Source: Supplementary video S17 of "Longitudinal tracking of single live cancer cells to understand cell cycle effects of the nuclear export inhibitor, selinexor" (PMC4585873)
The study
The authors follow individual live HT1080 human fibrosarcoma cells by time-lapse microscopy to relate cell cycle stage to cell fate under drugs, chiefly selinexor, which binds exportin-1 (XPO1) and blocks nuclear export.

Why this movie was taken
It is one of several single-cell examples from a non-synchronized culture given 1 µM selinexor. The tracked cell is in the center of the field and was in G1-phase (red) when treated. Cells stably express the FUCCI cell cycle sensors: red is mKO2-hCdt1(30/120), present in G1; green is mAG-hGeminin(1/110), present from S-phase until anaphase. Both together (orange to yellow) mark early S-phase; green alone marks late S, G2 and mitosis. Fluorescence is overlaid on phase-contrast (grey). Single panel, one frame every 10 min, 351 frames; the printed clock starts at 0 h and its last label, partly cut off, appears to read 59 h. No scale is given.

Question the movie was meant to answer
What happens to the FUCCI color and the fate of a cell treated with selinexor in G1-phase?

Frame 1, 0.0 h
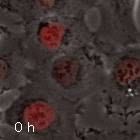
These are HT1080 fibrosarcoma cells, flat and adherent, and the experiment asks whether a G1 cell can still enter S-phase once nuclear export is blocked. Normally XPO1 carries proteins with a nuclear export signal out to the cytoplasm, including p53 and several cell cycle inhibitors. Selinexor occupies its cargo groove, so such cargoes should build up in the nucleus and could hold the cell in G1 or push it toward death. The FUCCI sensors report which ubiquitin ligase is active: APC/C-Cdh1 destroys the geminin fragment in G1, while SCF-Skp2 destroys the Cdt1 fragment once S-phase begins.

At the start, the central cell is in G1, since its nucleus holds mKO2-hCdt1 and no evident mAG-hGeminin. Its Cdt1 signal is much weaker than in the neighbours above and below it. Because the fragment accumulates through G1, this cell is probably early in the phase, although lower sensor expression would look the same. Dark patches inside the nuclei are probably nucleoli, which the sensor largely avoids. The central cell is spread, with an intact rounded nucleus and no blebbing or shrinkage, so no drug effect is apparent yet. If it commits to replication, geminin should appear and Cdt1 then fall; if it arrests, Cdt1 should persist.

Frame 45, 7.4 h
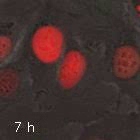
The central cell stays in G1 and keeps accumulating mKO2-hCdt1. Its nucleus brightens steadily from the first hours, to about 3.5 times its starting signal by 7.3 h, yet it still reaches only about 70% of the bright neighbour beside it, which has also brightened. Continued synthesis with little SCF-Skp2 degradation would produce this rise, and it supports the earlier reading of early G1 over simply low sensor expression. No mAG-hGeminin appears in this nucleus, so APC/C-Cdh1 is probably still active and S-phase has not visibly begun. A geminin-positive cell passing at the edge near 6 h shows the reporter is detectable here. A Cdt1-positive nucleus with a scalloped edge also appears near 6 h without geminin, so that cell is in G1 too.

The central cell remains attached and motile, and its nucleus changes from round to oval as it lies against its neighbour, perhaps through spreading or crowding. The nucleolar gaps fade, at least partly because the stronger fluorescence masks phase contrast. Untreated G1 cells also accumulate Cdt1, so this does not yet distinguish normal progress from a selinexor-induced arrest.

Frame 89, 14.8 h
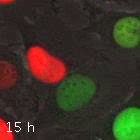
The central cell remains in G1 while neighbours under the same drug enter S-phase. Its nucleus keeps accumulating mKO2-hCdt1 with no visible mAG-hGeminin, so APC/C-Cdh1 probably stays active and SCF-Skp2 has not cleared the Cdt1 fragment. Untreated HT1080-FUCCI cells spend only about 5 h in G1 (PMC6627020), so this cell is already well overdue.

By contrast, the cell to its right and another below it gain geminin from about 8 h. The lower one has lost almost all its Cdt1 by 13 h, while the right one is mostly geminin-positive but still tinged with Cdt1. The scalloped nucleus passes again near 11 h still in G1, then begins to gain geminin at about 14 h. Selinexor therefore does not block S-phase entry in every cell. The right-hand cell carried no more Cdt1 than the central cell at 3–6 h, so a head start in G1 is not evident from the sensor. Differing levels of inhibitors such as p21 could decide instead, though none is measured here.

The central nucleus elongates, then bends into two lobes of unequal brightness by 14.8 h, perhaps from folding, though an overlapping nucleus cannot be excluded. The cell shows no clear sign of death. Persistent Cdt1 now favours prolonged G1 over normal progression, but late entry remains possible.

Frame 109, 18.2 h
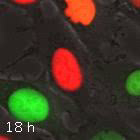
The central cell is still held in G1, now more than 18 h after selinexor. Its nucleus keeps strong mKO2-hCdt1 and shows no mAG-hGeminin, so SCF-Skp2 has not begun clearing the Cdt1 fragment and APC/C-Cdh1 probably remains active. The signal is near saturation, so any further accumulation would be hidden. Untreated HT1080-FUCCI cells complete a whole cycle in about 15 h, with about 5 h in G1 (PMC6627020), and an untreated cell filmed in the same study does much the same. This strengthens the case for a drug-prolonged G1.

The two-lobed nucleus evens out by about 16.5 h, dents again near 17 h and becomes a smooth oval by 18.2 h. No second nucleus separates from it, so reversible folding or tilting during movement now looks more likely than overlap. The untreated cell's G1 nucleus is also indented, so this shape need not be a drug effect. The cell shows no sign of dying.

The geminin-positive neighbour to its right loses most of its remaining Cdt1 tint, consistent with progress through S-phase. Above, the scalloped nucleus returns with geminin well above its level at 14 h but undiminished Cdt1, so it is still in early S-phase. Its scallops were present while it was in G1, so they do not mark dying.

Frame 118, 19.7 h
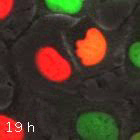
The central cell is still held in G1 but remains mechanically active, so whatever restrains its cycle has not disabled motility. Its nucleus keeps intense mKO2-hCdt1 and shows no mAG-hGeminin, while a geminin-positive neighbour squeezes past its flank between 18.5 and 19.2 h. Once that cell has passed, the central cell spreads a broad, curved margin into the space it vacated.

The central nucleus turns and becomes shallowly kidney-shaped from about 19.2 h, with its dent facing the incoming double-positive cell. Contact pressure or cytoskeletal pulling during repolarization could cause this, and it resembles the earlier reversible bending.

The double-positive cell crawls alongside with its nucleus intact and its scalloped edge confined to one side. Its geminin and Cdt1 signals barely change, consistent with a slow early S-phase. The scallops are probably nuclear lobulation, whether from a faulty earlier division or cytoskeletal forces. They have lasted since it was in G1 at about 6 h, so they are a stable feature of this cell and not a step in its death; the movie cannot tie them to selinexor.

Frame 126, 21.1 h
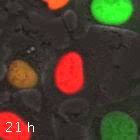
The central cell is still held in G1 at 21 h: its nucleus keeps intense mKO2-hCdt1 with no visible geminin, so the balance of degradation has not flipped toward S-phase. Its nucleus stays smooth-edged and the cell attached, with no sign of death.

The main change is traffic between cells. The lobulated double-positive cell squeezes along the central cell's flank, its nucleus narrowing by 20.2–20.4 h, then moves off by 21.1 h with its scallops and sensor balance largely preserved. Scallops that survive such reshaping suggest a lasting defect in nuclear form rather than passing pressure.

The central nucleus loses its dent by about 20.2 h, just when that neighbour lies closest, which weakens my contact-pressure explanation. It then elongates, tapering briefly at 20.9 h, probably as cytoskeletal forces shift during repolarization.

A second, dimmer double-positive cell arrives by 20.9 h, probably in early S-phase, adding to the evidence that cells under the same drug differ in cycle state.

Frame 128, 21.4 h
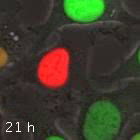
The central cell stays in G1, with no step toward S-phase over these 20 minutes. Its nucleus keeps strong mKO2-hCdt1 and shows no visible geminin, so the same degradation balance probably holds.

The cell is still actively reshaping itself. A shallow dent appears on one flank of its nucleus at 21.2 h and nearly flattens by 21.4 h, while the nucleus becomes shorter and broader, probably through shifting cytoskeletal tension. A broad, thin lamella with a bright rim fans out beside it, apparently the central cell's own, which would place the nucleus toward the cell's rear, as in a crawling cell. The whole field shifts together by 21.4 h, so the nucleus's displacement is not evidence of migration.

That shift also brings further geminin-positive nuclei into view at the edges, showing that more cells under the drug have passed into S-phase or beyond. The central cell shows no sign of death.

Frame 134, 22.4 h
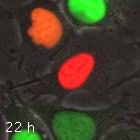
The central cell is still held in G1 at 22.4 h. Its nucleus keeps strong mKO2-hCdt1 without visible geminin, and the cell stays attached. The nucleus lengthens and tilts, with a shallow dent on one flank around 21.9 h that smooths out again, much like the earlier reversible bending. A thin dark line at the nuclear end of the cell by 22.4 h may be a trailing tail, which would fit the nucleus lying toward the rear.

The scalloped double-positive cell, recognizable by the same one-sided lobes, comes back alongside from 21.7 h. It has now stayed Cdt1-rich and double-positive for over 8 h since geminin appeared at about 14 h. Untreated HT1080 cells spend only about 2 h with both sensors (PMC6627020), and the lower neighbour here changed over within about 5 h. Progress into S-phase therefore appears slow or stalled in this cell.

The bright geminin-positive nucleus above develops a dim notch from about 21.9 h on the side facing that arrival. Local thinning or folding as the two cells crowd could explain it.

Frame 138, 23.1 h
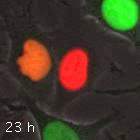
The central cell remains in G1 at 23 h: its nucleus keeps strong mKO2-hCdt1 with no visible geminin, and the cell stays spread and attached. The thin dark line at its nuclear end is gone by 22.6 h, leaving a short bright edge beside the nucleus. This probably marks retraction of a trailing tail, although the movie does not show the tail being drawn in. The nucleus then turns more upright and flattens along one flank, again without lasting deformation.

The scalloped double-positive cell crawls past the bright geminin-positive cell and settles beside the central cell by 22.9 h, with a thin boundary between them. Its sensor balance shifts slightly toward geminin. If this continues, its S-phase entry is slow rather than stalled, as I had suggested it might be.

The notch in the geminin-positive nucleus fades by 22.8 h and is gone by 23.1 h as the scalloped cell moves away, which supports temporary folding or thinning under crowding rather than nuclear damage.

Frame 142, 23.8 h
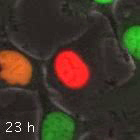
The central cell is still held in G1 near 24 h: its nucleus keeps strong mKO2-hCdt1 with no visible geminin, so there is still no sign of the switch to S-phase degradation. The cell remains attached and continues to reshape. A dent on one nuclear flank is clearest at 23.4–23.6 h and smooths into a tilted oval by 23.8 h, another reversible bend, probably from shifting cytoskeletal tension.

Its contact with the scalloped double-positive cell loosens. The thin boundary between them sharpens into a bright margin, and a gap opens by 23.8 h as a broad cell edge pushes in from above. The central nucleus now sits near this freed margin, with a wide lamella ending in an angular edge on the far side, consistent with a rear-positioned nucleus.

The scalloped cell's balance drifts a little further toward geminin, mainly as its Cdt1 signal dims. This favours slow S-phase entry over a stall, and its lobulation persists as it moves away.

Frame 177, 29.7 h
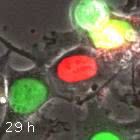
The central cell is still held in G1 at nearly 30 h, while neighbours under the same drug now appear to be dying. Its nucleus keeps strong mKO2-hCdt1 with no visible geminin, so the degradation switch of S-phase entry has not occurred.

Beside it, Cdt1-positive cells turn compact and phase-bright from 25.8–26.6 h, with granular, bleb-like material around them. This suggests apoptosis, and their sensor places them in G1. A rounded, phase-bright geminin-positive cell sits nearby from 26.3 h and could be in mitosis or dying. The mixed signal by 29.7 h arises where a geminin-positive cell moves in over the Cdt1-containing debris, so it is not early S-phase.

Another neighbour changes state without dividing. Its flat, lobed nucleus loses about 70% of its geminin between 24.4 and 29.2 h and regains a faint Cdt1 signal, with no rounding or division seen. APC/C-Cdh1 may have switched on without mitosis, as in the mitotic bypass described in other cells (PMC7619399), though dying cells can also lose sensor.

At 27.3–27.6 h a second flat Cdt1-positive cell slides across the central one, and their overlapped nuclei briefly look like one rod before parting by 27.8 h. The central cell itself stays attached, without shrinkage.

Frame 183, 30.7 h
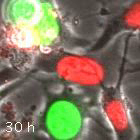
The central cell is still held in G1 at 30.7 h but can crawl, so its cell cycle block has not disabled motility. Its nucleus keeps strong mKO2-hCdt1 with no visible geminin. It moves past the dying cluster, tilting along a cell border at 30.3 h before levelling again. Several neighbours and the debris slide the same way by different amounts around a centred nucleus, so the view probably follows this cell.

Inside the cluster, the mixed signal resolves by 30.2–30.3 h into a geminin-positive body beside granular, Cdt1-containing debris, as expected if separate cells overlap. The rounded cell keeps its geminin with no anaphase seen. If it is the one that had rounded by 26.3 h, it has stayed round for over 4 h, whereas mitosis takes about 1 h in untreated HT1080 cells (PMC6627020). Mitotic delay or death is therefore more likely than a normal division.

Two more Cdt1-positive nuclei come into view, so other cells also remain in or have re-entered G1. The compact one nearest the central cell sends a long, thin process past its flank toward the other.

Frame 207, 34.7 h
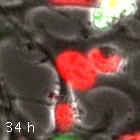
The central cell is still held in G1 near 35 h, with strong mKO2-hCdt1 and no visible geminin, while its neighbours' processes stretch across it. The compact Cdt1-positive cell's long process ran beside the central nucleus at 30.8 h; from about 31.2 h the nucleus lies over its line, and the strand emerges on both sides, reaching toward another Cdt1-positive cell. Another strand joins by 33.4 h. They run along featureless areas without nuclei, probably bare substrate. Most of these strands therefore seem to be neighbours' tails or retraction fibres, though some could be the central cell's own. The compact cell stays in line with its strand and moves up along it, so the gap has shortened by 34.7 h. The central nucleus remains intact, with no sign of death.

A second compact Cdt1-positive cell closes in, its nucleus repeatedly bent around a dark compartment that may be a vacuole or just crowded cytoplasm.

From the cluster emerges a smooth, oval, mostly geminin-positive nucleus by 32.2 h, so that cell is intact. Its Cdt1 rises through 33.2 h while geminin holds, unlike the falling Cdt1 of ordinary S-phase progress. Selinexor-treated cells do keep dying: by 34.7 h a blebbed, phase-bright geminin-containing body, probably apoptotic, enters nearby.

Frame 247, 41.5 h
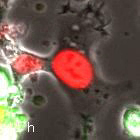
The central cell is still in G1 at 41.5 h: its nucleus keeps strong mKO2-hCdt1 with no visible geminin. Now more than 40 h into treatment, this looks like a sustained arrest rather than delayed S-phase entry, although the arresting protein is not measured. The nucleus settles into a broad, smooth oval with clear nucleolar gaps, its outline about a sixth larger than near 24 h at similar sharpness, through flattening, true growth or both. Broad cytoplasmic arms with curved edges now surround it, and bright vesicles appear beside it by 40.3 h. Such flattening can accompany lasting arrest, but is not proof of senescence.

The compact Cdt1-positive neighbour comes alongside by 35.2 h, presses close until about 39.3 h, then separates. Its Cdt1 becomes dimmer and speckled without geminin, and its cytoplasm granular, suggesting stress or early death rather than S-phase entry. The cell with the bent nucleus moves away still notched but without the dark compartment, which weakens the vacuole idea.

Bright, granular geminin-containing bodies arrive by 41.5 h, probably dying cells.

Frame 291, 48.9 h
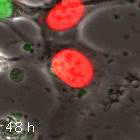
The central cell remains arrested in G1 at about 48 h on the printed clock. Its nucleus keeps strong mKO2-hCdt1 and no diffuse mAG-hGeminin, so the degradation switch of S-phase entry still has not occurred. A clump of geminin-containing granules, probably remains of a dying cell, lies under or in one of its cytoplasmic arms from about 42 h and touches the nuclear edge by 44.3 h. Between 44.8 and 45.2 h most of the clump beside the nucleus disappears just as orange to bright specks appear over it. The specks are therefore probably this debris, overlying the nucleus or taken up by the cell, rather than geminin accumulating inside the nucleus. They stay patchy, move from its middle to different edges, and travel with the cell; whether it has engulfed them cannot be told.

As the speckled Cdt1-positive neighbour draws away, a fine strand spans the gap at 42.6–44.0 h and is gone by 45.2 h, probably a retraction fibre. That neighbour is still intact when last seen, so early death remains unproven. Other Cdt1-bright cells and an elongated geminin-positive cell pass by, so drug-treated survivors still differ in cycle state. The central cell stays spread with broad arms and a smooth nucleus, showing no sign of death.

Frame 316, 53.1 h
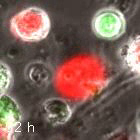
The central cell is still arrested in G1 at about 52 h on the printed clock and has outlasted many cells around it. Its nucleus keeps strong mKO2-hCdt1 with no diffuse mAG-hGeminin. It looks broader and softer-edged from about 50 h, but defocus could cause much of that, so I would not call it swelling.

Around it, rounded, phase-bright cells carrying Cdt1, geminin or both become common from 49.6 h, many granular and probably dying or dead. A smooth, balloon-like body with dim, diffuse Cdt1 at 51.8 h suggests late membrane failure. Several come and go between frames, as detached cells would. Death under selinexor is therefore not confined to one cycle phase.

The bright Cdt1-positive neighbour above draws away by 51.8 h, leaving thin parallel strands, probably its tail. The specks shift toward one nuclear edge by 50.2 h and wander on that side of the nucleus without leaving it, which favours attached or internalized material over loose debris.

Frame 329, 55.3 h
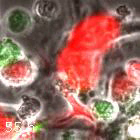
The central cell is still arrested in G1 at about 55 h on the printed clock, and it still crawls. Its nucleus keeps strong mKO2-hCdt1 with no diffuse mAG-hGeminin. It bends beside a curved cell edge at 53.8 h and recovers to an oval by 54.3 h. Rounded bodies beside it then slip past in a common direction, consistent with continued migration.

A second living, flat, Cdt1-positive cell approaches from 53.8 h, touches by 54.3 h and overlaps it by 55.0 h. The apparent doubling of the nucleus is therefore crowding of two G1-like cells, not growth, and a faint boundary at 55.3 h argues against nuclear fusion. At this point the tracked nucleus is the lower of the two, and the newcomer lies above.

Below, a spindly cell carries Cdt1 signal along branched processes, perhaps because sensor has leaked from its nucleus. The geminin-containing specks move off the nucleus by 53.8 h but stay beside it, so they probably cling to the cell or lie in its cytoplasm.

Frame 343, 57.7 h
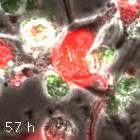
The central cell most likely remains arrested in G1 at 57 h on the printed clock, but crowding now makes its nucleus hard to tell apart. The overlapping Cdt1-positive cells pack into a shorter, broader mass with no diffuse mAG-hGeminin, so nothing suggests S-phase entry. From 56.1 h the mass draws in against the spindly Cdt1-carrying cell below. The rounded, bright upper lobe is continuous with the newcomer that arrived from above, so the tracked nucleus is probably in the paler, creased part beneath it, partly covered by debris and by the spindly cell. Cell overlap probably explains the uneven signal, though sensor leaking into cytoplasm is possible. The yellowish specks stay local, as debris would. Taut bright edges reach up to a granular clump by 57.3 h, so living cytoplasm here still seems to hold tension.

Nearby, a geminin-positive and a Cdt1-positive rounded body, separate at 55.6 h, come together by 56.1 h and then look like one phase-bright, orange-centred body. That mixed signal is probably stacked dying or dead cells, not early S-phase, so some earlier double-positive rounded bodies may have been the same.

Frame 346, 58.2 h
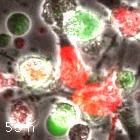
The crowded Cdt1-positive mass comes apart, and its parts point to separate cells rather than one dying cell. The printed clock runs ahead between the frames at 57.8 and 58.0 h, so about an hour seems to be missing and the separation itself is not recorded. Afterwards a tapered upper nucleus, enclosed by taut, bright cell margins, lies above a creased lower mass near the spindly Cdt1-carrying process. The view centres on the upper one, so it is presumably taken as the tracked cell, but before the gap the tracked nucleus probably lay in the lower part, so either could be it. Both keep strong mKO2-hCdt1 without evident geminin of their own, so G1 arrest appears to persist either way. The upper nucleus's narrowing probably reflects stretching.

The lower mass turns orange where a rounded rim lies against it, with granular geminin-containing bodies around it. Stacking explains this better than S-phase entry.

Dead or dying cells now crowd the field. Smooth spheres hold dim geminin or Cdt1, and a phase-bright body bears a smooth geminin-filled bulge. These are probably large membrane blisters filled with sensor leaked from failing nuclei, in cells from different cycle phases.

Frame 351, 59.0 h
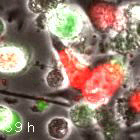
The tracked cell reaches the end of the movie most likely still arrested in G1 after about 59 h of selinexor. The centered, tapered nucleus keeps strong mKO2-hCdt1 without diffuse mAG-hGeminin, and I see no division, S-phase entry or clear death. It narrows further by 59.0 h, probably stretched between taut cell margins, so it still seems under tension. Crowding and the missing hour before 58.0 h leave real doubt about which Cdt1-positive cell was tracked earlier, but neither candidate has entered S-phase.

The lower Cdt1-positive cell loses its orange tint by 58.3 h, then draws in its pointed protrusion and compacts into an oval by 58.8 h. Its creased surface could mean stress. A yellowish tint reappears only where it meets a geminin-containing granular body, supporting stacking over S-phase entry.

The geminin-filled blister moves around its phase-bright body between 58.2 and 58.5 h, as if a dead, detached cell were rolling. Selinexor therefore leaves different outcomes side by side: death in many cells and lasting G1 arrest in this one, though its later fate is unknown.

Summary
FUCCI reports which ubiquitin ligase is active: APC/C-Cdh1 destroys the geminin fragment in G1, and SCF-Skp2 destroys the Cdt1 fragment once S-phase begins. Selinexor blocks XPO1, so export cargoes, including p53 and cell cycle inhibitors, should be retained in the nucleus; the movie does not measure them. In other sarcoma cells selinexor causes G1 arrest and can do so without p53 (PMC4941336).

The tracked cell starts in G1 with weak Cdt1 signal, which rises steadily about 3.5-fold by 7 h and later nears saturation. It never shows diffuse nuclear geminin, so the switch to S-phase degradation apparently never occurs, although untreated HT1080 cells spend only about 5 h in G1 (PMC6627020). Neighbours under the same drug gain geminin from about 8 h, or 14 h in a cell with a lobulated nucleus. The arrested cell still crawls and repeatedly bends and restores its nucleus; an untreated cell's nucleus is indented too. Neighbours' thin processes cross it from about 31 h, and by 41 h it has broad arms.

Neighbours apparently start dying from 26 h, and rounded or blistered bodies carrying either sensor are common after 50 h. The tracked cell shows no clear death or division by 59 h, although overlap from about 55 h and about a missing hour just before 58 h obscure its identity.

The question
The cell treated in G1 keeps Cdt1 and gains no nuclear geminin: it arrests in G1 for about 59 h without dividing or clearly dying. The movie answers the question clearly up to about 54 h and partly at the end. The frames at 0, 21.1, 29.7 and 48.9 h show Cdt1 persisting; the specks at 48.9 h are patchy and probably local debris rather than S-phase geminin. At 59.0 h either of two touching cells could be the tracked one, but both hold Cdt1 and neither shows geminin of its own. Final fate beyond the movie is unknown. Arrest is only one outcome: another cell of the study treated in G1 shrinks and dies there by about 23 h. One cell cannot prove that selinexor caused the arrest or identify its mechanism, although an untreated cell in the same study leaves G1 by about 7 h after dividing and enters its next mitosis at about 15 h.

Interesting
The arrested nucleus grows in outline, to about 1.7 times its first-hours area by 41–49 h, without S-phase entry. Blocked export could enlarge it, as XPO1 inhibition does in fission yeast (PMC9410708). Confidence is low to moderate: flattening and display saturation also broaden the outline, and another arrested selinexor-treated cell in the study does not enlarge. Confocal nuclear and cell volumes, with DNA content, in treated and untreated G1 cells would test this.

Geminin-containing specks appear over the nucleus at 45 h, just as a clump of similar debris beside it disappears, and then travel with the cell. It may have engulfed fragments of a dying neighbour. I am confident they come from local debris, but unsure they are internal. Labelling dying cells with a pH-sensitive dye and staining lysosomes would tell.

Neighbours under one dose diverge. One enters S-phase from about 8 h although its Cdt1 was no higher than the tracked cell's, and the lobulated cell stays double-positive for about 10 h, against about 2 h normally (PMC6627020). Another loses about 70% of its geminin between 24 and 29 h and regains a little Cdt1 without visibly dividing, possibly skipping mitosis. The divergence is clear; differing p53/p21 levels as its cause are a guess. Tracking cells from mitosis with p21, CDK2 and chromatin reporters, plus p21 knockout, would test it.

